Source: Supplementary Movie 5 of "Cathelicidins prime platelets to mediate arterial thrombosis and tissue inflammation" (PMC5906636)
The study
The authors study cathelicidins, antimicrobial peptides (LL-37 in humans, CRAMP in mice), and whether they influence platelets, thrombosis and inflammation. Here, platelets were isolated from wild-type donor mice, labelled with rhodamine, treated outside the body and injected (10 million per mouse) through a tail vein catheter into an anaesthetised mouse with an exposed cremaster muscle.

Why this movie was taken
It is the vehicle condition, in which donor platelets were not exposed to CRAMP; a companion movie uses CRAMP-treated platelets. It is a single-panel, greyscale, real-time intravital epifluorescence recording of postcapillary venules inflamed by surgical trauma (20x water objective). Rhodamine marks the transfused platelets. The legend calls the recipients wild type; the text describes LysM-eGFP mice (mostly neutrophils green), so the recipient strain is unsure. Nothing in the frames labels individual structures. The printed clock runs from 13:54:10 to 13:54:48, about 38 s. No scale bar; venules studied were 20-40 µm wide.

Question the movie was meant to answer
How do vehicle-treated transfused platelets behave in the vessels, and do any interact with the vessel wall?

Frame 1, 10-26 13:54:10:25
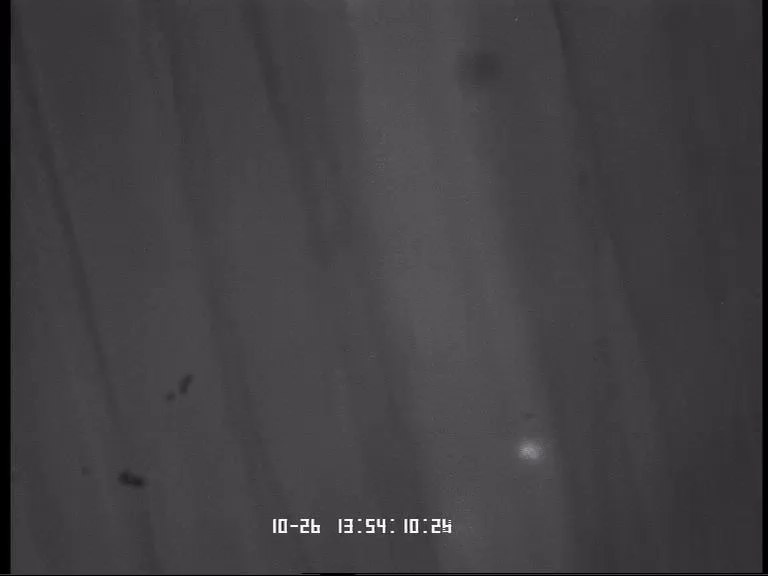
The cremaster is a thin sheet of striated muscle, and a postcapillary venule, probably the broad paler band with soft edges, runs lengthwise among its parallel fibres. Blood normally carries discoid, resting platelets through such a vessel in well under a second, while the endothelium keeps them quiet with nitric oxide, prostacyclin and the ADP-degrading enzyme CD39. Surgical trauma shifts that balance: in other inflamed venules, the endothelium exposes P-selectin and von Willebrand factor, which can briefly tether platelets and make leukocytes roll. This movie tests how much wall contact handling, labelling and inflammation produce without CRAMP, so that any extra adhesion by CRAMP-treated platelets can be judged against it.

At this moment the lumen is almost empty of detectable donor platelets, as expected when a few labelled cells are diluted among unlabelled ones. One rhodamine-bright body lies inside the venule near one wall. Its compact, unstreaked shape suggests slow movement or arrest, but one frame cannot separate a held platelet from one passing. Taking the venule as 20–40 µm wide, the spot spans several micrometres, more than a single mouse platelet; glare, a small aggregate, or a platelet riding on a leukocyte could each explain that. No thrombus is visible.

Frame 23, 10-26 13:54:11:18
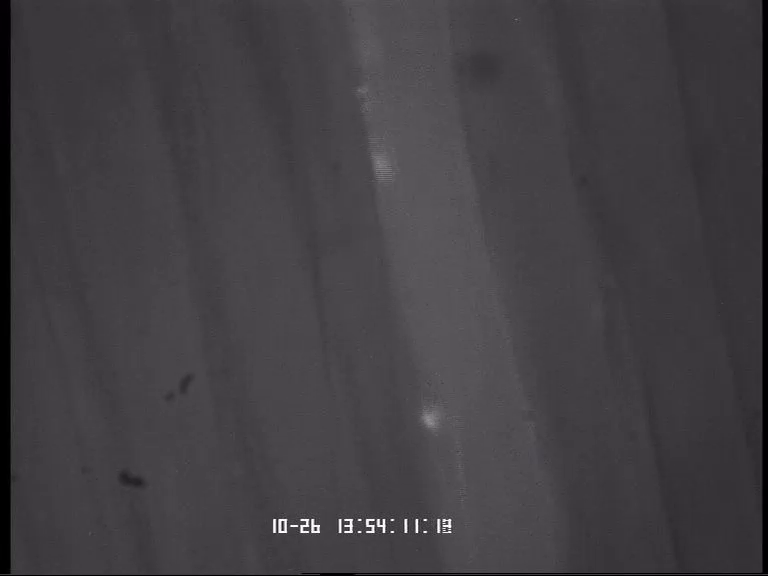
At least one rhodamine-bright body is held by the venule wall and then lost. It keeps its place for roughly 0.6 s, then disappears between closely spaced frames, too abruptly for the concurrent refocusing to explain easily, so it probably detached into the stream. The earlier question of held or passing is thus settled as brief holding.

Along the opposite wall, a second body creeps forward by about half a vessel width in 0.4 s, roughly 25–60 µm/s if the venule is 20–40 µm wide. That is far slower than typical free flow and fits rolling. Another body upstream appears to follow faster, while tiny specks there stay put and may be adherent platelets or refractile wall.

Such short-lived contacts probably reflect bonds that form and break under shear, perhaps platelet GPIbα or PSGL-1 with endothelial P-selectin or von Willebrand factor. A labelled platelet carried by a rolling leukocyte would look similar. No aggregate grows.

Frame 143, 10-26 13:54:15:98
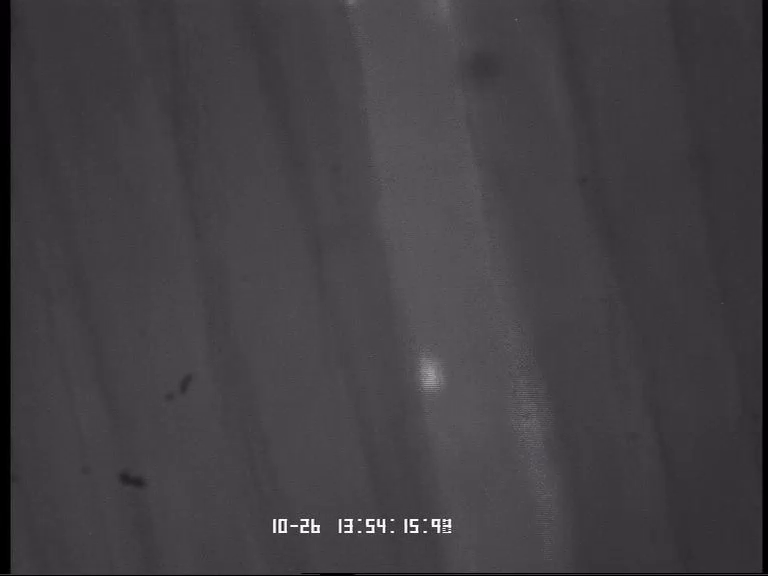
Wall contact continues without build-up, and a platelet-sized spot now gives the longest hold so far. It sits on the upstream wall from about 10:8 to 13:6, roughly 2.8 s, dimming and returning with focus but keeping its place. It then appears to creep away as a pair of tiny spots at roughly 20–45 µm/s. This departure argues against a fixed refractile point in the wall and fits one or two tethered platelets whose bonds slowly give way, perhaps GPIbα or PSGL-1 with endothelial von Willebrand factor or P-selectin. From about 15:2 to 15:6 a short chain of similar spots almost stops farther along that wall, and is lost once a larger body has passed.

The larger bodies roll faster and skip. One covers about 2.5 vessel widths between 12:78 and 13:58, roughly 60–125 µm/s. The body now at the wall probably entered near 15:3, crept, then jumped nearly three widths in 0.16 s, roughly 350–700 µm/s, before creeping again.

These bodies look about 4–8 µm across, so small clusters or leukocytes carrying labelled platelets are possible, as is leukocyte signal leaking through if the recipient is LysM-eGFP. In surgically exteriorised cremaster, P-selectin-dependent leukocyte rolling is well known (PMC4396399). New bodies are entering along both walls.

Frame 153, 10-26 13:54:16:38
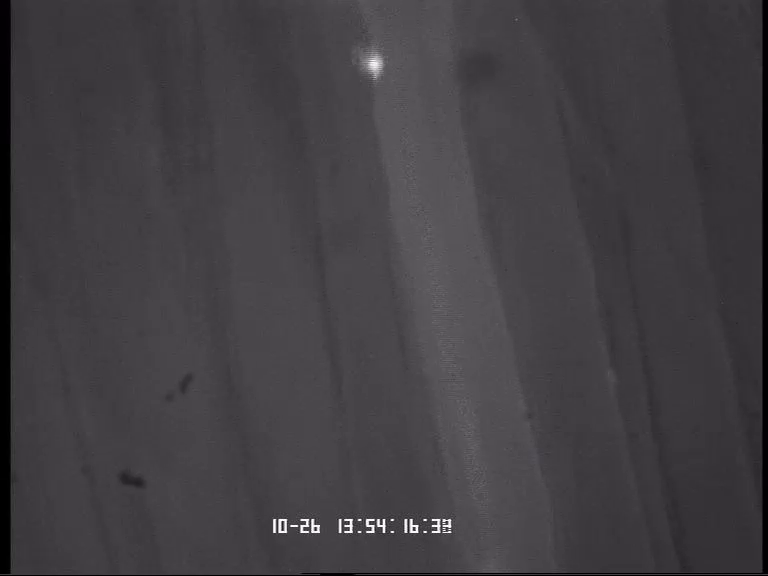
The wall contacts stay transient: one labelled body appears to let go as another arrives on the same side of the venule. The body there at 15:98 creeps, then covers about half a vessel width by 16:16, averaging roughly 55–110 µm/s. It is gone by about 16:25. Leaving the view by then required several-fold faster travel, consistent with the last tethers breaking and flow taking over, though loss of focus is not excluded. Bodies at about 11:3 and 12:2 also crept along this downstream stretch and then sped away, so the wall or the flow there may favour release.

Upstream, a second body follows that wall at roughly 45–90 µm/s. Both are fast for classical leukocyte rolling but slow for free venular flow, so skipping on brief bonds, probably P-selectin or von Willebrand factor dependent, is plausible; near-wall drift without bonds could look similar.

In sharper focus each bright core shrinks, so blur inflates apparent size and the leukocyte-carrier idea is only one option; single platelets or small clusters remain possible. Neither body arrests or recruits others.

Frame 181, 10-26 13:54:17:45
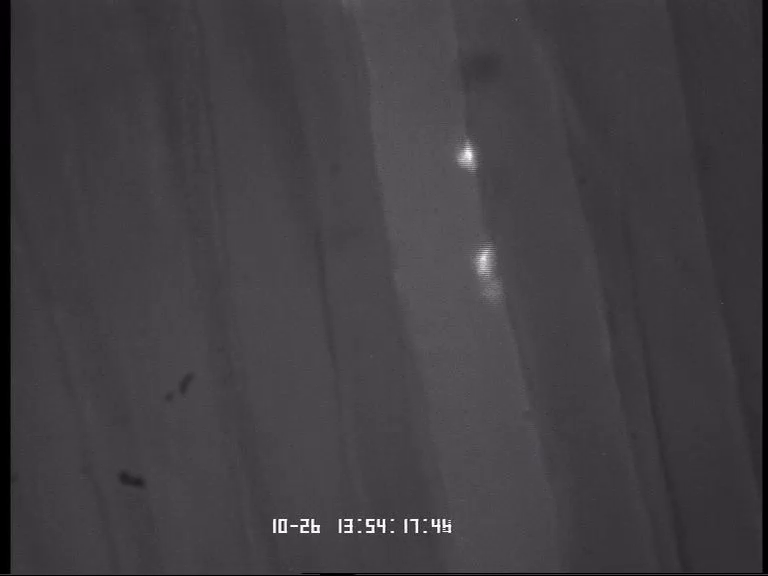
The venule now shows free flow and wall-retarded travel side by side. The body upstream at 16:38 creeps until about 16:42; at about 16:50 a streak starts just beyond its last position and runs almost four vessel widths down the same wall. Its front advanced at roughly 0.8–1.6 mm/s, which fits release into flow, though a new passing platelet could look the same. A fainter streak lies within the lumen.

On the opposite wall, two compact bodies move at roughly 70–180 µm/s, then slow to about 15–60 µm/s, although tissue motion may add to the slowing. With flow so much faster, bond-free drift, which I had kept open, is less likely. Intermittent tethering, probably through GPIbα or PSGL-1 to endothelial ligands, fits better. The leading body pulls slightly ahead; a fainter patch in front of it could be a skip caught in blended frames or a second platelet. Neither arrests, and they do not aggregate.

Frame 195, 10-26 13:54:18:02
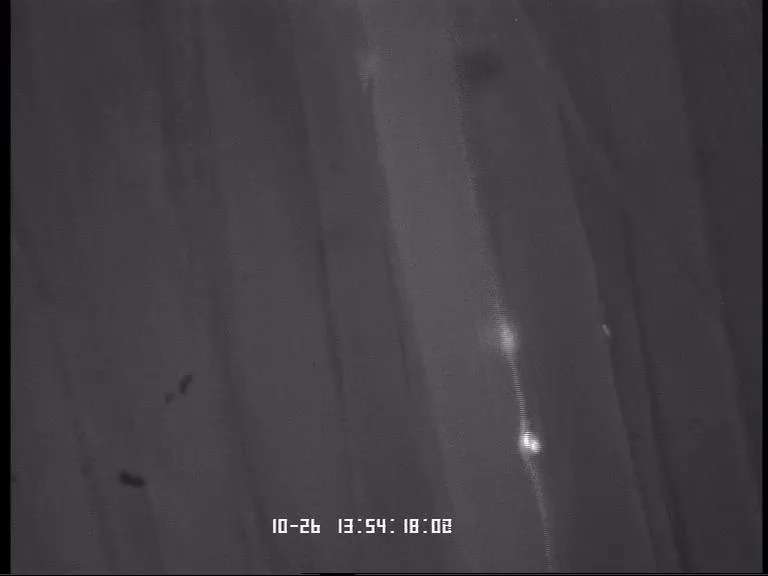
Two bodies on the same wall now move in a stop-and-go pattern, and the follower brakes on the same stretch of endothelium where the leader had crept about half a second earlier. The leader creeps at roughly 65–130 µm/s, skips about one vessel width in 0.1–0.15 s, then slows to roughly 25–60 µm/s. The follower creeps first and makes its main jump only after the leader has slowed. Tissue motion would carry both together, so it cannot explain the jumps. Probably a few bonds, such as GPIbα or PSGL-1 to endothelial ligands, fail under shear and new ones form downstream; the shared braking stretch could be a more adhesive patch or a place where flow at the wall is weaker.

The faint patch ahead of the leader was probably its next position in a blended frame, since no extra body persists there. The leader's core now looks double, hinting at a small cluster or a leukocyte carrying platelets.

A streak along this wall reaches past both bodies, most likely an uncaptured platelet in fast flow; a membrane tether between them would not extend beyond the leader. A fainter body creeps along the opposite wall. None arrests firmly.

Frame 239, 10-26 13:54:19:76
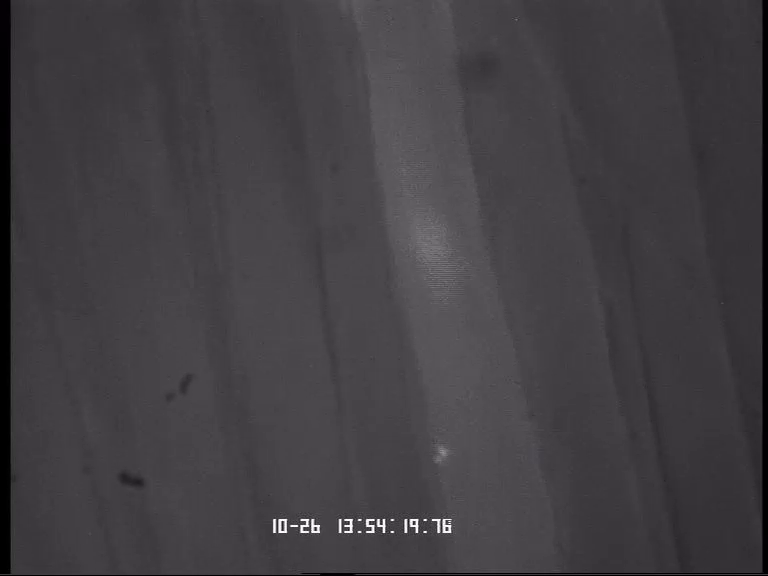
The wall brakes one labelled body again and again along the venule without capturing it. If it is the same body throughout, it covers about four vessel widths in 1.7 s. It speeds up around 18:2, slows to roughly 15–25 µm/s near 18:6–18:8 and again near 19:1, and creeps at about 30–60 µm/s by 19:76. Streaks along both walls point to flow near 1 mm/s, so extra tethers probably slow this body, perhaps GPIbα or PSGL-1 binding endothelial ligands.

The pair on the opposite wall does not simply roll out of view. Between about 18:1 and 18:24 both leave their slow stretches at roughly 130–270 µm/s, while the body across the lumen also accelerates. Three coincident jumps on two walls suggest a brief surge in flow that broke or outpaced their tethers, although chance remains possible for a single episode.

A second body later follows the same side as the first, pauses briefly near the entry, then speeds up to 110–220 µm/s while the first creeps. It becomes diffuse and appears over the lumen, so it has probably lost tethers or lies on another part of the curved wall, out of focus. None arrests or recruits an aggregate.

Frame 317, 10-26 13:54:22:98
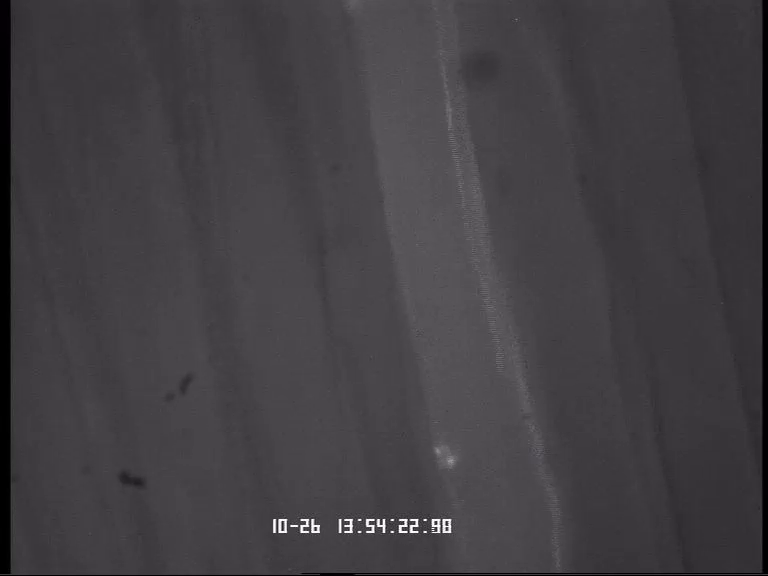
The venule wall slows another body almost to arrest while other donor platelets stream past. A diffuse, out-of-focus body lies almost still on the earlier creeping side from about 20:0 to 20:6, then moves off and is gone by about 21:0, so this brake too was temporary. By 20:82 new bodies travel along both walls, and the one on the wall opposite the earlier slow body is lost by 21:28.

If the body on the earlier creeping side at 21:84 is the one there now, it first moved at roughly 60–160 µm/s, then only 10–25 µm/s for about 0.6 s. Streaks on the opposite wall, from one or several platelets, span several vessel widths, so flow remains fast. This contrast makes bond-free drift unlikely for this body; braking probably comes from several simultaneous bonds, such as P-selectin–PSGL-1.

It slows on the downstream stretch where bodies at about 11:3, 12:2 and 19:7 also crept. The repetition suggests a feature of the wall, perhaps a more adhesive endothelial patch or a place where shear is lower. Its separate bright lobes shift arrangement while it creeps, consistent with a rolling leukocyte carrying platelets or a tumbling platelet cluster. No thrombus forms.

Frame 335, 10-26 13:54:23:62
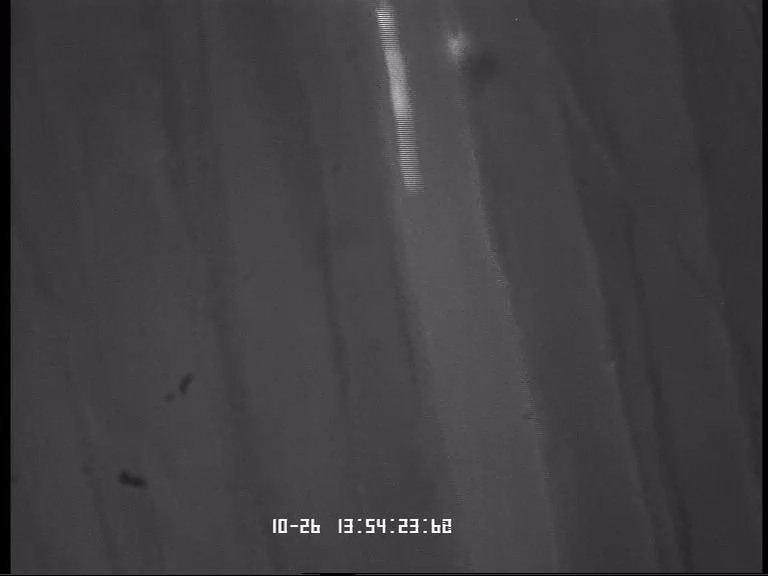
The near-arrested body now lets go, so even hard braking of a large body is reversible here. It creeps until about 23:04, smears downstream along its wall at 23:18, roughly 200–500 µm/s if that is one 40 ms exposure, and is gone by 23:22. Its last bonds, perhaps P-selectin–PSGL-1, probably failed under shear. Earlier bodies on this wall (11:3, 12:2) also sped away from this stretch, so its downstream edge may mark the end of an adhesive or low-shear place. Over the same moments, a newly arriving body on the opposite wall barely moves, so a flow surge or tissue shift is a poor explanation for this release.

The newcomer then advances about half a vessel width, averaging roughly 25–50 µm/s, and almost pauses again by 23:62, as expected of stop-and-go rolling. Meanwhile a bright, broad streak about two vessel widths long passes along the wall the first body left, at about 1 mm/s or more. Its strength suggests a cluster or a leukocyte carrying platelets, though sharper focus on one platelet could contribute. Wall proximity alone therefore does not ensure capture.

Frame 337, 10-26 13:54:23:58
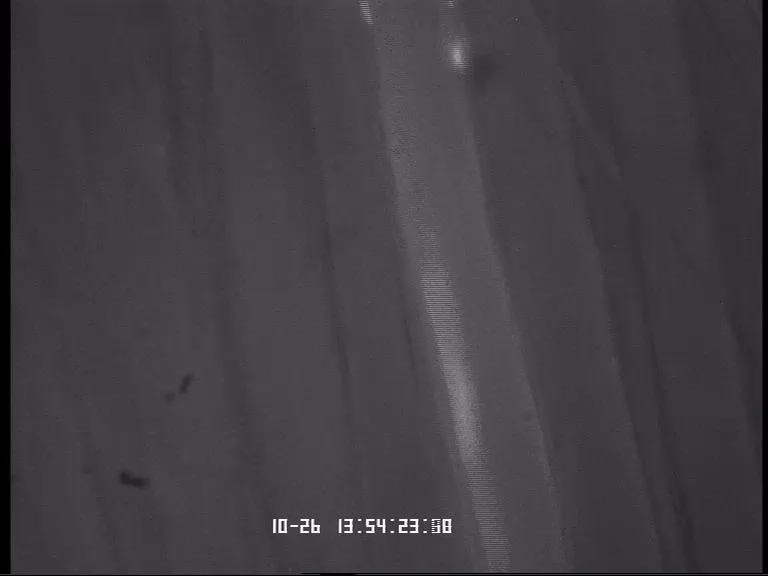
Flow carries one platelet-bearing body past the wall uncaptured while another, on the opposite wall, is held back. If the downstream streak is the body seen at 23:62, its front has advanced nearly four vessel widths in about 80 ms (the clock digits are blended, but this frame is later), roughly 0.9–1.9 mm/s. That confirms the fast-transit reading of the earlier streak. It now looks longer, fainter and slightly farther from the wall, perhaps because it entered faster streamlines, though defocus could contribute.

Over the same interval, the body on the other wall shifts only about an eighth of a vessel width, at least twenty-fold slower and too little to show whether its pause has ended. Such a gap between bodies near the margins of one vessel favours tethering of the slow one, probably through P-selectin–PSGL-1 or GPIbα. More signal enters upstream along both walls, but no cluster forms around the slowed body.

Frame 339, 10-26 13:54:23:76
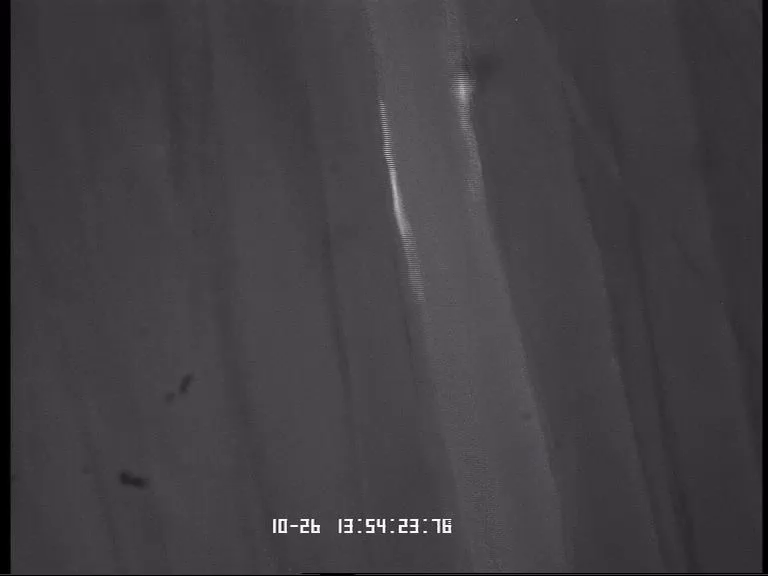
The body held near one wall has resumed rolling, answering the question left open at 23:58. It advances about 0.4 vessel widths in roughly 0.1 s, averaging about 60–200 µm/s, so some tethers have probably failed without full release. A faint streak now extends more than one vessel width ahead of it. That could be the body starting a skip or the platelet seen entering behind it passing by; this frame cannot separate them.

On the opposite wall, a thin streak spanning over two vessel widths, about 1–2 mm/s for a 40 ms frame, hugs the endothelium without capture. It is probably the body that was entering there. Its bright middle may be overlap of the two video fields, so it does not show a pause. This narrow, sharp trace fits a single platelet in focus, and shows that a bright streak need not mean a cluster or leukocyte carrier. The previous broad streak has gone, leaving nothing attached.

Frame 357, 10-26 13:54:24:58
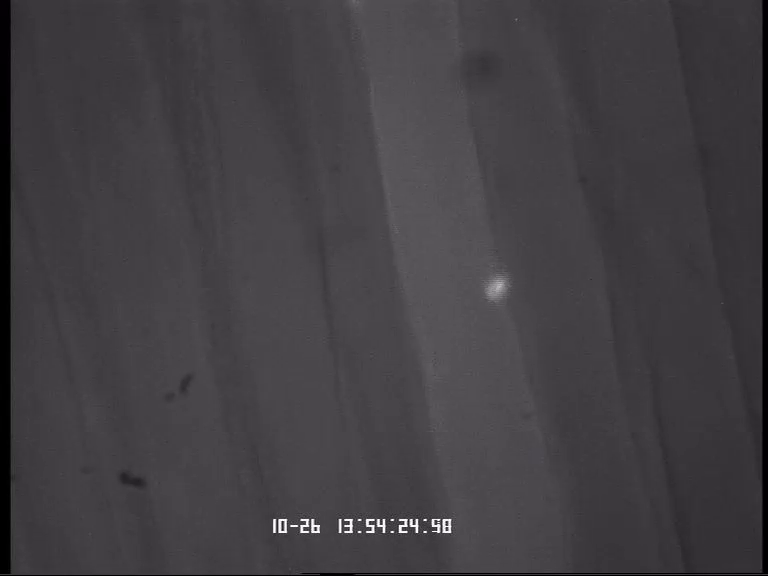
The body on the creeping side remains loosely tied to the venule wall and travels by skips and pauses. It covers about 2.2 vessel widths in 0.8 s, averaging roughly 55–110 µm/s. After a short skip it slows to about 25–65 µm/s, jumps another half width around 24:16, then slows again to roughly 30–70 µm/s. Its bonds probably form and fail in small numbers, perhaps P-selectin–PSGL-1 or GPIbα–von Willebrand factor, though tissue motion could alter individual steps.

The faint streak ahead of it at 23:76 was most likely another platelet passing: the body takes until about 24:16 to reach the streak's far end, so it was not this body's skip.

On the opposite wall, the fast platelet is gone by 23:84, leaving nothing attached, and new signal is just entering upstream. The creeping body's broader, dimmer spot probably reflects defocus rather than platelet spreading. It neither arrests nor gathers visible labelled neighbours.

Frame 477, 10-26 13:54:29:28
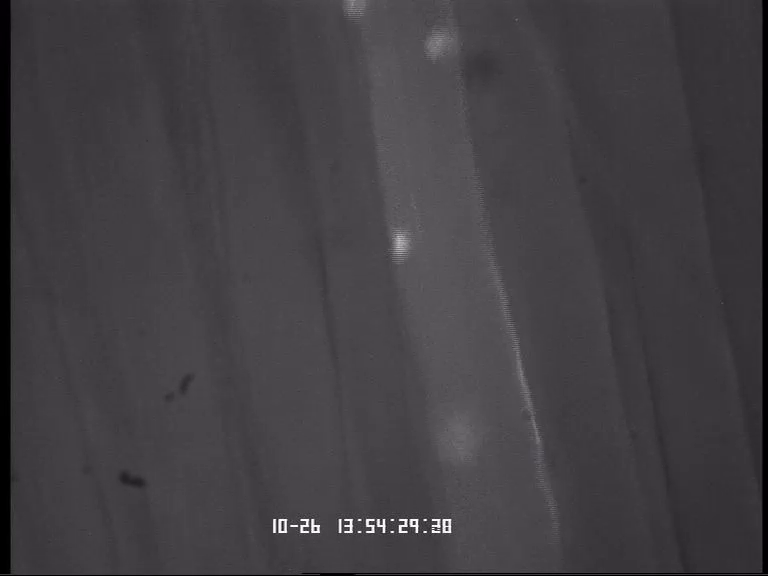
The venule wall clears itself, passes a sparse traffic, then receives a new group of platelet-bearing bodies. The creeping body is gone by about 25:0. One bright body waits at the upstream edge of one wall near 26:4–26:7 and then skips away; otherwise only dim or tiny signals appear until about 28:5. Bodies moving at earlier speeds would take seconds to cross this view, so the lull argues for intermittent arrival and against lasting capture.

During it, spots of only about 1–2 µm, the size of single platelets, show brief tethering without a larger carrier in view. One holds on one wall for about 0.5 s until 27:1, shifting by no more than 1–2 µm, and another holds on the opposite wall for about 0.4 s near 27:5; a third creeps near 28:8.

By 29:28 a body that entered near 28:6 leads along one wall, averaging roughly 60–130 µm/s, with another behind it and one upstream on the opposite wall. A fourth, diffuse body arrived in fast flow: at about 29:1 a streak along the leader's side ends in a patch that then moves at only about 20–45 µm/s, on the downstream stretch where earlier bodies had braked. This is probably capture from the stream, out of focus on the curved wall. Another streak passes the opposite wall at roughly 0.7–1.4 mm/s, so flow remains fast. Brief bonds probably slow the compact bodies, without visible clustering.

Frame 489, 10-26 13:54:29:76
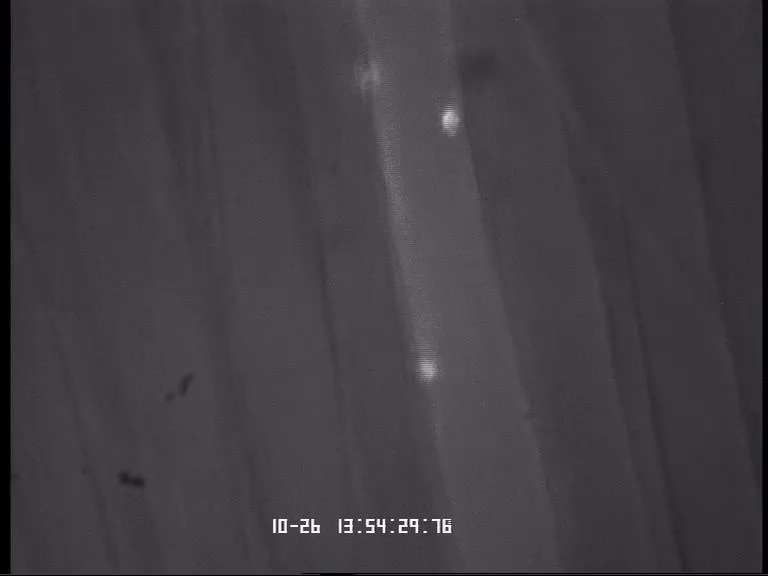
The wall-bound bodies slip and brake in turn, and where they are on the wall seems to matter. The leading body creeps at roughly 20–45 µm/s, pauses near 29:60 partway along its wall, then skips about 0.7 vessel widths by 29:68, at roughly 170–340 µm/s, before slowing again. The body on the opposite wall creeps until about 29:62, then speeds up to roughly 80–160 µm/s. Over the same moments, the body behind the leader, which had already made its own skip, slows to roughly 10–25 µm/s.

The first two accelerate together, so a shared push from flow is possible for them. The third brakes on the upstream stretch where the leader itself had crept about 0.8 s earlier, which a surge alone does not explain. Probably each depends on a few bonds, such as P-selectin–PSGL-1 or GPIbα–von Willebrand factor, that hold better on some stretches of endothelium, or where flow at the wall is weaker, and then fail and re-form downstream.

The diffuse body was indeed slow at first, then moved about 0.6 vessel widths within 0.08 s and was gone by 29:62. A faint streak behind the leader suggests another platelet in fast flow. None arrests or clusters.

